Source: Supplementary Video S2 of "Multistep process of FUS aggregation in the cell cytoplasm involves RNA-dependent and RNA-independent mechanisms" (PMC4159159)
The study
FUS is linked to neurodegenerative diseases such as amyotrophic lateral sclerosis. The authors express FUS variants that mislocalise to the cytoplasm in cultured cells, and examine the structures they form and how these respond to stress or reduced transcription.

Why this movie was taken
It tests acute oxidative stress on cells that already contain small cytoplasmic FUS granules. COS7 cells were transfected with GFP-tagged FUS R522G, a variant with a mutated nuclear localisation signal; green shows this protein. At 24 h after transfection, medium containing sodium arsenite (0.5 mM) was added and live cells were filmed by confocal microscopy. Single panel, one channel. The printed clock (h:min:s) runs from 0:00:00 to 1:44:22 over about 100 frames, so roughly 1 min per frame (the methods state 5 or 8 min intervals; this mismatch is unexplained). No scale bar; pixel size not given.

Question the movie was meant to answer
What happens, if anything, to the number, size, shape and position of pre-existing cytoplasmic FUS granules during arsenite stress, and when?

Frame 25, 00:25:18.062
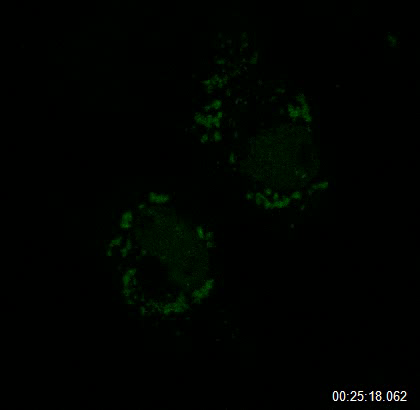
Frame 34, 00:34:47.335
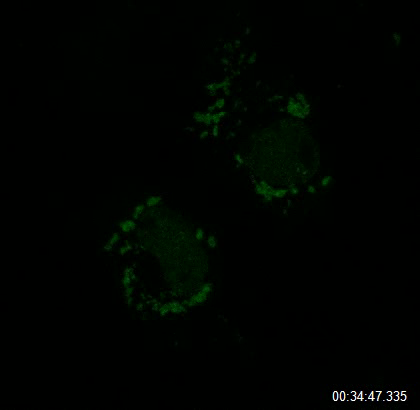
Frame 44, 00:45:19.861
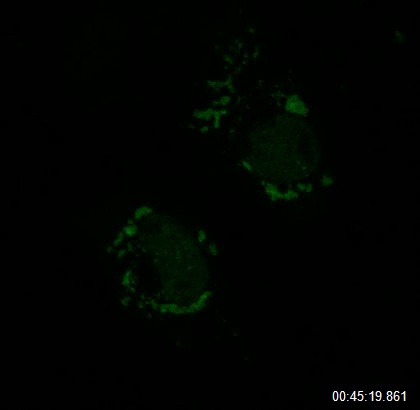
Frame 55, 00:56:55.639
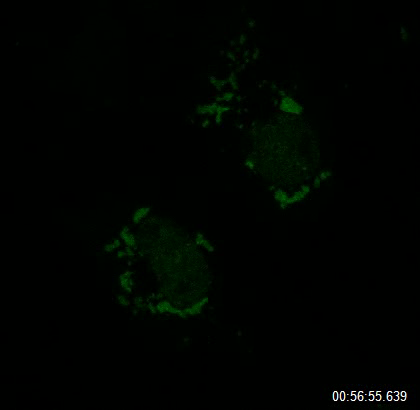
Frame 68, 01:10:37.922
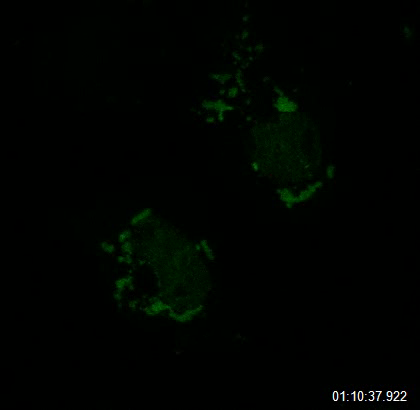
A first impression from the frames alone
A branched FUS cluster keeps near-perpendicular arms for over an hour and then tilts as a unit. From about frame 32 the cluster is a long bar with a side arm at nearly a right angle. By about frame 60 it is a cross, and in frames 80-100 the cross tilts while its arms remain. Fluid condensates would be expected to retract arms, and the mass above the same nucleus did smooth and compact at about frames 32-46. Two materials or two environments may therefore coexist in one cell. Persistent arms could mean solid-like material, or FUS held on a branched scaffold such as crossing microtubules, ER junctions or mitochondria. Those explanations are inference; the shape persistence is visible.

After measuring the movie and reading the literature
FUS cross keeps its arms but hinges
In one cell under arsenite stress, small FUS granules join into a single cross-shaped body that keeps its arms for about an hour without rounding up, while the angles between the arms change, so it does not turn as one rigid piece.

The tests that would settle the material question, FRAP across a junction, RNA or microtubule disruption and depth imaging, cannot be run here. What follows is the behaviour of one body in one of two cells.

COS7 cells carrying small cytoplasmic FUS R522G granules gather them into larger bodies after arsenite. Left of the upper cell's nucleus one becomes a cross. Its future lower arm is a separate granule at frames 28-34 and joins the bar at about frames 36-38. From then to frame 100, about 65 minutes, area stays 192-218 pixels and solidity 0.57-0.70, and the lower arm, after early shortening, stays 12-14 pixels long and about 4 wide. Solidity does creep upward, so slow relaxation is not excluded.

The cross does not tilt as a unit. By ring profiles the bar's halves turn 47 and 43 degrees and the lower arm 9. Jittering the junction by up to two pixels in separate frame windows leaves a difference of 27-32 degrees, with the same sign in all 300 draws; a pixel-PCA check gives about 42 degrees for the bar and none for the arm. It hinges, or two touching bodies slide. Neighbouring granules approach each other and their axis turns with the bar, but affine fits mostly predict too little bar rotation and give the lower arm the opposite small sign to the ring profiles. Passive cytoplasmic shear is therefore a partial account, and active pulling remains open.

The contrast with the smooth mass above the nucleus is weak. Of seven large bodies followed from frame 60 to 100, none ends at solidity 0.9 or more. Three, including the cross, become slightly rounder; three become less compact, including that mass, which falls from 0.92 to 0.84; one is flat. Irregular shape is thus usual for large bodies here. Stress granules in S3 look compact but are too small, and of unknown scale, to be a proper control; S1 was not measurable by eye.

The likeliest explanation, inferred, is arrested coalescence of RNA-containing granules. The paper already calls these aggregates irregular constellations of granules, draws them as granules linked by RNA, and prints this cluster unremarked in Fig. 5A. An RNA matrix stops FUS-domain chimera condensates from fusing fully while their protein stays mobile, and FUS R495X in stress granules exchanges within seconds, so an unrounded shape does not prove a solid. A scaffold or overlap in depth would look the same.

What is left as new is small: in one body, the date of joining, the persistence and the hinge.

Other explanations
1. Granules held on an external scaffold (microtubules, ER, mitochondria): about 20%. For: straight bar, narrow arm of constant width; microtubules are reported as needed for stress-granule coalescence (review); crossing filaments could also scissor. Against: nothing in this movie tests it. Can coexist with arrested fusion.
2. Separate granules overlapping at different depths or merely touching: about 13%. For: one plane, limited resolution, and a hinge is what two sliding bodies would show. Against: one outline at three thresholds and common movement of about 26 px while in contact for about 65 min.
3. One rigid solid body: about 3%. For: arms persist. Against: bar and lower arm differ by 27-32 deg or more in every jittered repeat.
4. Slowly relaxing viscous liquid: about 4%. For: solidity rises slightly (0.62 to 0.67), early arm shortening. Against: arm width and length then hold for about 55 min.
5. Two materials or environments in one cell: not supported as stated, though not excluded. For: the mass reaches 0.96 at f60. Against: it then falls to 0.84 and turns angular, and most large bodies in both cells are irregular.
6. Codec, display or junction-placement artefact: <2%.

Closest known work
Nearest: PMC4159159 (source, opened): same cells and bodies, irregular granule constellations stated, cluster printed in Fig. 5A. Left as new: timing of the arm joining, arm persistence for about 65 min, and the hinge, in one body.
PMC7968931 (opened, passages): RNA matrix prevents full fusion of FUS-IDR/TIS11B chimera condensates, giving irregular networks with mobile protein. Differs: engineered chimera, no arsenite, no hinge described in the passages read.
PMC10191439 (opened, passages): arsenite stress granules are irregular and viscoelastic; large irregular ones postulated mature and solid-like. Differs: G3BP1 granules.
PMC3766239 (opened, passages): FUS R495X in arsenite stress granules exchanges fast (t1/2 3.6 s, about 87% mobile). Differs: stress granules in HEK-293, not these aggregates.
PMC3132543 (opened, passages): review, microtubules needed for stress-granule coalescence. Differs: not FUS aggregates.
PMC8811844 (listing only, not opened): FUS LC condensates with arrested coalescence.

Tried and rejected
- Unit tilt: rejected by three measurements.
- Whole-body orientation turns smoothly by about 45 deg and would mimic unit tilt, but it is dominated by the bar.
- My earlier reading that neighbours move 'in the same sense' as the cross: true for the bar only; narrowed.
- My earlier statement that a codec effect was absent was untested for shape; now tested, with a slightly larger lower-arm step near keyframes.
- Branched versus smooth as two materials: not upheld.
- S3 as size-matched control: too few large bodies, unknown scale.
- First neighbour tracker stuck; redone with centroids; fits with UBr are unreliable as it merges with UR by f100.
- No conversion to micrometres: no scale bar in the movie.
- Fig. S6 image could not be opened.

